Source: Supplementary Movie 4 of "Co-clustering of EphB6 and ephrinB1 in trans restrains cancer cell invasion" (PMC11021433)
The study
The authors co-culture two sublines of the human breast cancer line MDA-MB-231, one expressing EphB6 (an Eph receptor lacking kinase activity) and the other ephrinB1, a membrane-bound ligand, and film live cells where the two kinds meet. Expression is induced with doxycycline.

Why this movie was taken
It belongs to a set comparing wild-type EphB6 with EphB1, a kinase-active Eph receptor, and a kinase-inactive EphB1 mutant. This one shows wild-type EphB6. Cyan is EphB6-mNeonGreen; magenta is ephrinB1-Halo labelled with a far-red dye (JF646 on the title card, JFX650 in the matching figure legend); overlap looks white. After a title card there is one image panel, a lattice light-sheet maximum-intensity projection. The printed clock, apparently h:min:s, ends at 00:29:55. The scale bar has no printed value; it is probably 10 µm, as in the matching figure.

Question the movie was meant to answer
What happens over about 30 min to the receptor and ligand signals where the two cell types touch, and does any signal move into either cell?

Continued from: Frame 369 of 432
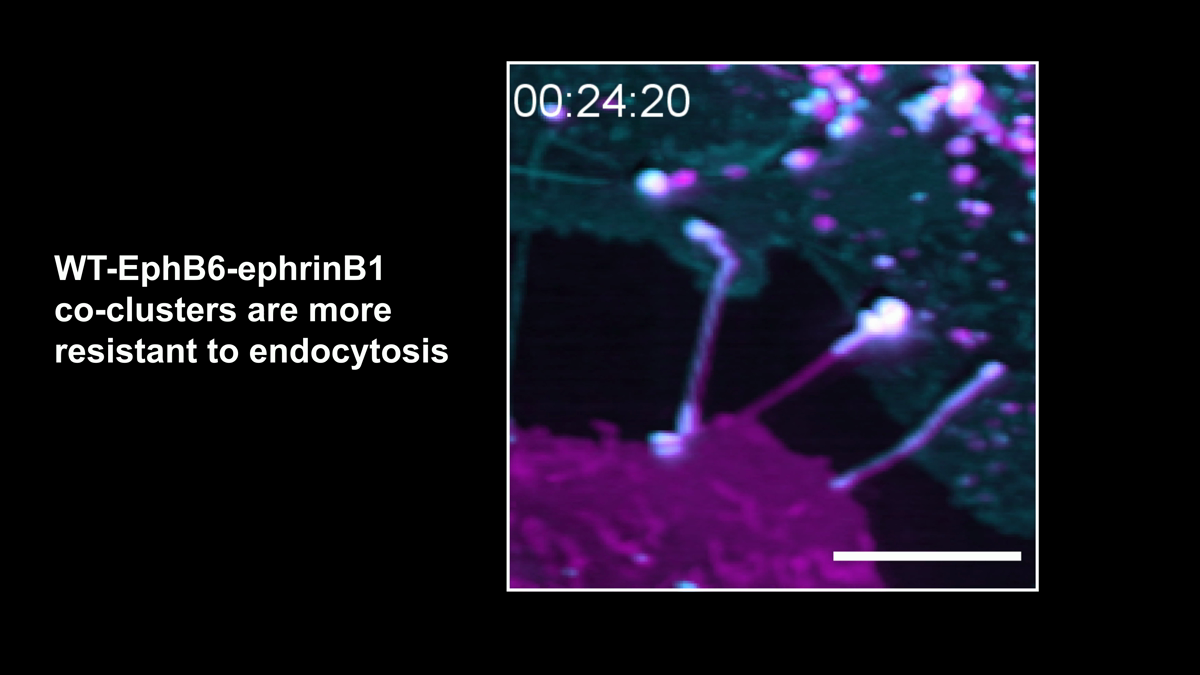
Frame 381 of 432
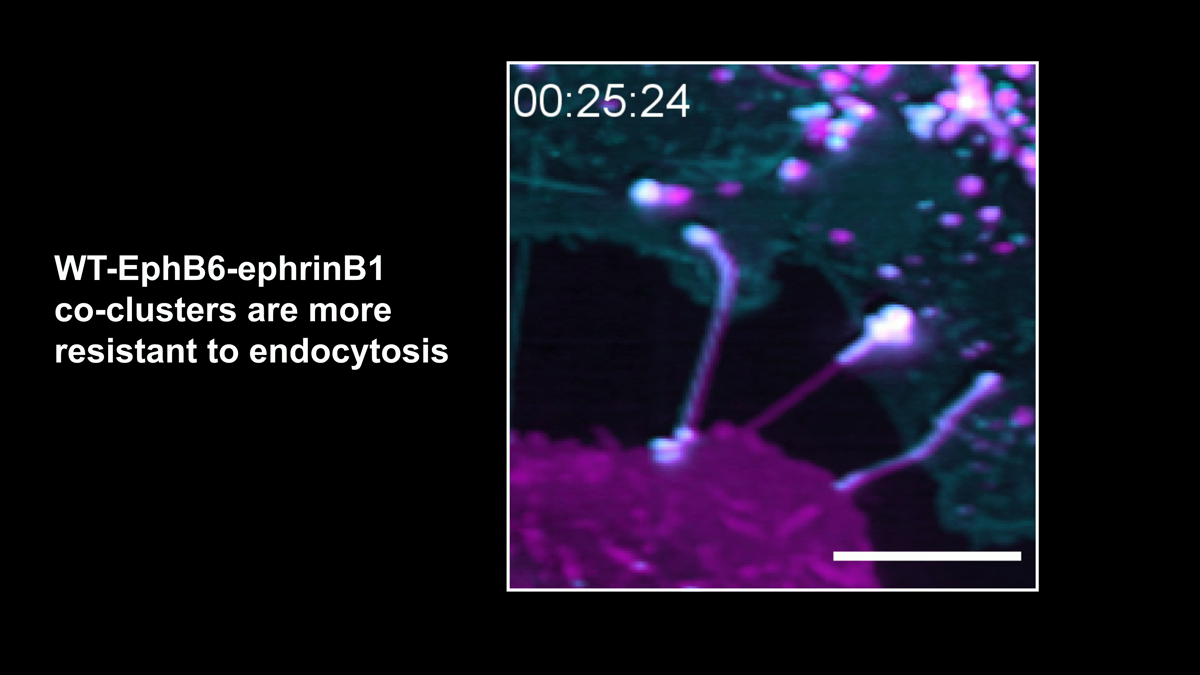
The EphB6 cell spreads around its contacts while the main co-cluster stays at the margin. The cluster shifts only about 0.5 µm and remains bright, its double-labelled neighbour moves with it, and neither goes inward, so retention now spans nearly the whole recording. The receptor-bearing neck neither lengthens nor retracts clearly.

Below the left branch, a small ruffled lamella advances about 1 µm, and the sharp kink there relaxes into a smooth bend, probably as membrane and actin shift beneath the shaft. A larger lobe spreads below the right filopodium, which bends more sharply with both ends attached. Spreading rather than collapse beside these contacts argues against strong local repulsion.

Deeper in the EphB6 cell, a ligand-rich punctum moves to about 2.5 µm from the bright double-labelled one by 24:52, then apparently returns without lasting fusion. Another shuttles roughly 1 µm toward the margin and back. Both suit bidirectional vesicle transport, not new uptake.

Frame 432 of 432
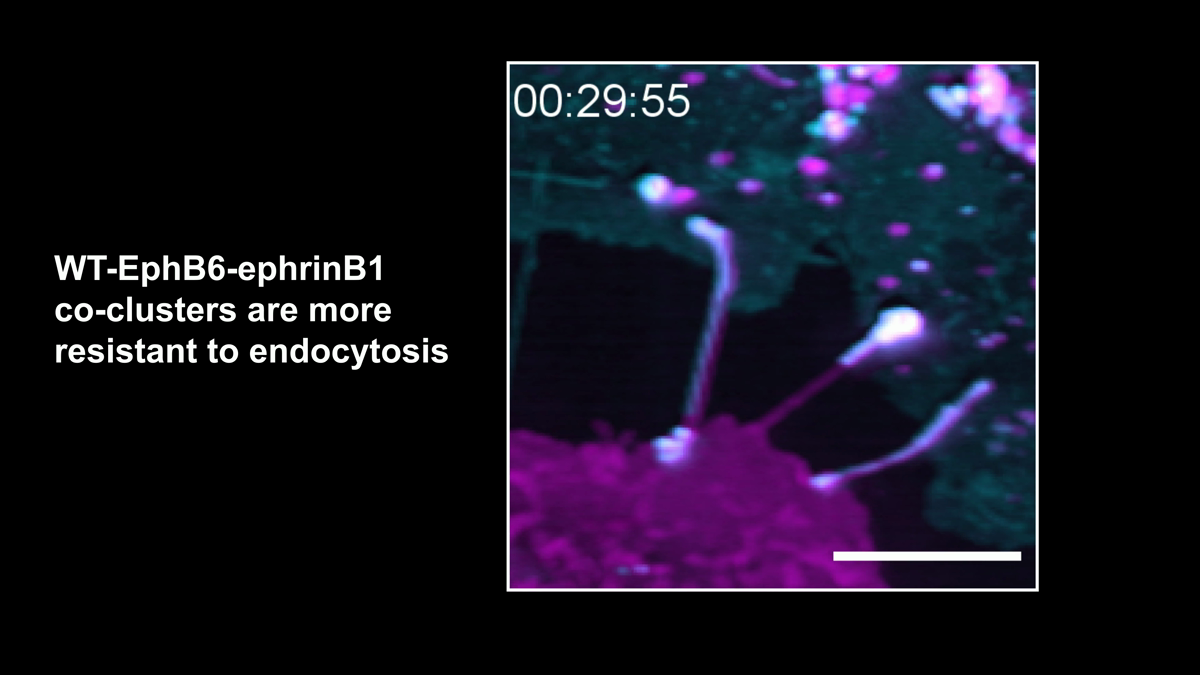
The EphB6 cell ends the recording with its main co-cluster still at the contact, so retention spans the full half hour. The cluster shifts only about 0.5 µm and rounds from a lobed shape into a smooth teardrop. Traffic around it is not one-way: a small double-labelled punctum docks and merges into it by about 26:44, while ligand-rich puncta appear beside it at 25:48, 27:15 and 29:39, the last moving about 2 µm away in 8 s. They may pass underneath or bud from it. Its core saturates the display, and that saturated EphB6 area has been shrinking as the cell's EphB6 also dims, so bleaching could hide or mimic a slow loss.

Beneath the left branch, the EphB6 cell's ruffle spreads into a flat lamella, and by 29:07 it links with the adjacent margin around a small gap. The right filopodium bows after 29:07 with both ends attached. Continued spreading and lasting bridges again argue against strong repulsion of this cell.

Deeper in, a double-labelled punctum joins a group of older puncta by 28:27, consistent with vesicle clustering.

Overall, large co-clusters resist removal here, while one small co-cluster was probably internalized. Whether EphB6 is more resistant than EphB1 needs the companion movies, and molecular turnover within the clusters remains unresolved.

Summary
EphB6 and ephrinB1 are membrane proteins on opposite cells, so they bind only where membranes touch. EphrinB1 filopodia already reached the EphB6 cell at the start, and both proteins were concentrated at their tips. By about 2 min EphB6 reached the ephrinB1 cell body along the middle bridge, probably on a protrusion following the filopodium. A small co-cluster left the margin after 5:35, moved inward in bursts and disappeared among deeper puncta just after 12:06, probably internalized. A thin double-labelled strand then let go of the bridge and retracted to the margin by 13:10. The largest co-cluster instead slid along the margin, jumped about 3 µm near 14:15, and stayed bright to 29:55. Two bundled filopodia separated by 17:41 while both tips held. EphB6 later spread down the right filopodium to the ephrinB1 cell. Several unbound filopodia withdrew, so the co-clusters probably act as load-bearing adhesions. The EphB6 cell ended by spreading beside its contacts, which argues against its strong local repulsion, although in another assay kinase-inactive EphB2 cells still showed repulsion with ephrinB1 cells [PMC5550979].

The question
Partly answered. Receptor and ligand co-cluster, and the largest cluster remains at the contact throughout (frames 157, 211, 294 and 432). Its core saturates the display, so a slow loss could be hidden. One small double-labelled cluster moves over the EphB6 cell (frames 157–243), probably by trans-endocytosis, although a projection cannot exclude surface sliding. Many ligand-bearing puncta were already there at the start, suggesting earlier transfer. In the ephrinB1 cell, one receptor-rich punctum came from outside the field and ran about 4.6 µm in 16 s, so reverse uptake elsewhere is possible; none was seen arriving from this contact. Retention fits the authors' claim. Their companion cards report endocytosis of both EphB1 and kinase-inactive EphB1, so kinase loss alone would not explain resistance, and of EphB6 co-clusters over longer times, so the difference is probably one of rate. One field cannot give that rate, and steady cluster replacement would look like retention.

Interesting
EphB6 extends along ephrinB1 filopodia, and by 22:04 the right one carries it almost to the ephrinB1 cell, with a double-labelled knob there at the end. Ligand may guide receptor-bearing protrusions, which could lie beside the filopodium or sheathe it; a companion movie's card describes double-membrane tubules. I am fairly confident of the spread, less of its mechanism. Separate membrane dyes, and an ephrinB1 mutant unable to bind, would test it.

The main co-cluster ends roughly 16 µm along the margin from its start (if the bar is 10 µm) with its filopodium attached. Kinase-poor Eph contacts may work as mobile adhesions. I am moderately confident, as filopodia overlapped near 8 min. Laser-cutting a bound shaft and measuring recoil would test for tension; photobleaching would test turnover.

Many puncta in the EphB6 cell are ligand-rich with little receptor. Receptor may be sorted away or degraded, ligand may enter without it, or acidity may dim mNeonGreen. I am confident of the pattern, not its cause. Acid-resistant tags, lysosome markers and blocked acidification would separate these.

